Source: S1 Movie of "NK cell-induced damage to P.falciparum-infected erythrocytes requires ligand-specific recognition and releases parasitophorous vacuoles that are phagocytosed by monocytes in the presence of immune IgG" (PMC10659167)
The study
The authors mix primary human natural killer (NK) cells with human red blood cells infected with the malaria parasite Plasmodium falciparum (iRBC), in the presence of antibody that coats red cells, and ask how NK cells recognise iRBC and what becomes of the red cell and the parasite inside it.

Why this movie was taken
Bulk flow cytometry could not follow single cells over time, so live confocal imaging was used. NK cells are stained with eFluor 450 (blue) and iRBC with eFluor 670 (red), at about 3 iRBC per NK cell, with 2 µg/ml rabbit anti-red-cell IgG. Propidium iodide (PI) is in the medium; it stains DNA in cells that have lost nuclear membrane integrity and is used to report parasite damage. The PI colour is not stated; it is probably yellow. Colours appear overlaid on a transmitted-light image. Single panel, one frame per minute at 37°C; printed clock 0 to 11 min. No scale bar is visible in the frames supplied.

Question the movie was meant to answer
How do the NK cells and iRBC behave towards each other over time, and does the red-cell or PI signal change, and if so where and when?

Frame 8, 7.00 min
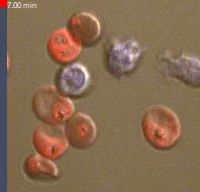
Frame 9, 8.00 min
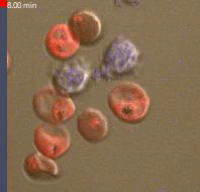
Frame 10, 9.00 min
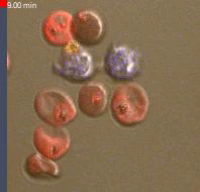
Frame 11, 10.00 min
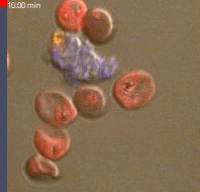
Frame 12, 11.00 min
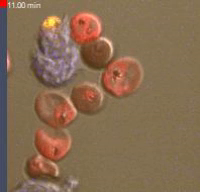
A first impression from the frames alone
PI-positive parasite remnant stays fixed at a free pole of the NK mass through large shape changes. The body moves with the NK cells for three frames and separates from the upper red-cell pair. The NK mass elongates, then regroups into two lobes, yet the body remains at its outer tip. Passive sticking would allow any position. A stable polar position suggests capping of CD16-bound IgG on host-membrane fragments, transport to a uropod, or a partial phagocytic cup (inference). NK cells are not usually considered phagocytes.

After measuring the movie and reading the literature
Killed parasite stays attached to its NK cell
In one event, a dye-positive malaria parasite stays against the natural killer cells that covered its red cell and moves with them for two minutes, but it begins on the flank rather than at a fixed pole, and in a companion movie a similar parasite is left behind.

The pole claim rests on one event and three frames, and the measurement went against it. The markers needed to test capping, a uropod or uptake are not in this movie.

What is seen: an NK cell covers one infected red cell at 3-4 min, and at 9 min a propidium-iodide-positive body appears beside it. Strongly yellow pixels number 0 in frames 1-9, then 12, 20 and 104. The body travels about 33 px with the NK cells, while red cells at lower left shift under 1 px per frame and the upper red cell moves the other way. Attachment and travel therefore stand.

What does not stand is 'fixed at a pole'. The contact begins 77-79 degrees off the NK long axis, passes 32-39 and ends at 12-16; its radius is never extreme (percentile 0.13-0.28, 0.60-0.63, 0.53-0.75). The late position, at the outer edge of the upper lobe, does favour the first reader, and the mask may exaggerate the early angle. But two NK cells have merged, so front and rear cannot be assigned, and ordinary sticking predicts an unchanged contact rather than a random position.

Of four other movies, none shows a PI-positive body carried at a pole. In S3 the one PI-positive body free of a visible ghost is left behind near (151,117), the gap growing from 9 to 70 px; others lie in ghosts on the flank. In S2 an NK tail is at a nearly still ghost in all six frames viewed from 101 to 160, though the mask gives a 25 px gap in one of 14 frames. In S5 a free vacuole lies at an outer NK edge, without PI and without transport. Blue signal borders the S1 body on the NK side only, in at most 4 of 8 sectors, so there is no closed cup; a shallow one is possible.

The ordinary explanation is that the NK cell keeps hold of its antibody-coated target membrane and drags what is fastened to it. The authors write that NK cells mostly remained attached to damaged red cells, and that in S3 ghost membrane was dragged away while the vacuole stayed. That the S1 body is held by ghost membrane is inference; the authors could not determine ghost formation there. Dragging of targets by human NK cells was mentioned before (PMC3945532), and release from opsonized targets depends on CD16 shedding (PMC6122987). What remains new is one short joint movement, of low interest.

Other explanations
1. Capping of CD16-bound IgG and transport to a uropod, about 6%. For: the move from flank towards the long axis over three frames could itself be read as transport; an NK tail holds the S2 ghost. Against: two cells merged, no markers, front/rear unknown, S3 release. Untested.
2. Partial phagocytic cup, about 4%. For: single plane; blue excess borders the body over part of its rim. Against: in the 8-13 px ring around it, clear blue excess (above background SD) is found in at most 3 of 8 sectors in frame 10, 4 of 8 in frame 11 and 2 of 8 in frame 12, on the NK side only; no closed blue rim. A shallow cup is not excluded.
3. Body only loosely adjacent, pushed or carried by neighbours, about 8%. For: two intervals only; the upper red cells are displaced too. Against: it moves with the NK mass, opposite to the upper red cell.
4. Free vacuole bound directly to the NK surface, about 6%. For: S5 outer-edge vacuole. Against: S3's free vacuole is not held. Antibody on the S1 body was not measured.
5. Display or compression artefact, <1%: absent in nine frames, present in three consecutive ones.

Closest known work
Nearest: PMC10659167 (source, opened), same cells; NK cells stay attached to damaged targets and, in S3 Fig, drag ghost membrane. Left over from S1: one 33-px joint movement of a PI+ body, not described in the text read. PMC3945532 (opened at passages): NK cells in an 'attachment' phase seek to migrate while bound and occasionally 'dragged target cells along' (data not shown); other target cells, no parasite. PMC6122987 (opened at passages): CD16 shedding promotes detachment from opsonized targets; with shedding blocked an NK cell stayed on a dead target to the end. PMC6019063 (opened at passages): live imaging of NK lysis of infected red cells; remnants not tracked in the passages read. Not opened, abstract only: PMC8161413 (trogocytosis review); PMC2726936 (NK internalisation of Pseudomonas), so NK particle uptake has precedent.

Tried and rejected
'Fixed pole' tested by long-axis angle, radius percentile and bearing: rejected for frame 10 at all three thresholds. Drift tested on lower-left red cells: under 1 px per frame. Closed cup tested by a blue ring profile: no full rim; a shallow cup remains possible. S2 attachment by mask: gap 1.4-9.2 px in 13 of 14 frames and 25 px in frame 152; that outlier could be unstained tail missing from the mask or a real gap, frame 152 was not viewed, so continuous attachment is not proven by measurement. The S3 mask is unstable when cells overlap, so only the isolated-body departure is used. Capping cannot be tested. Five literature searches on attachment, uropods, trogocytosis, remnant carriage and NK phagocytosis gave no polar parasite carriage; weak evidence of absence.

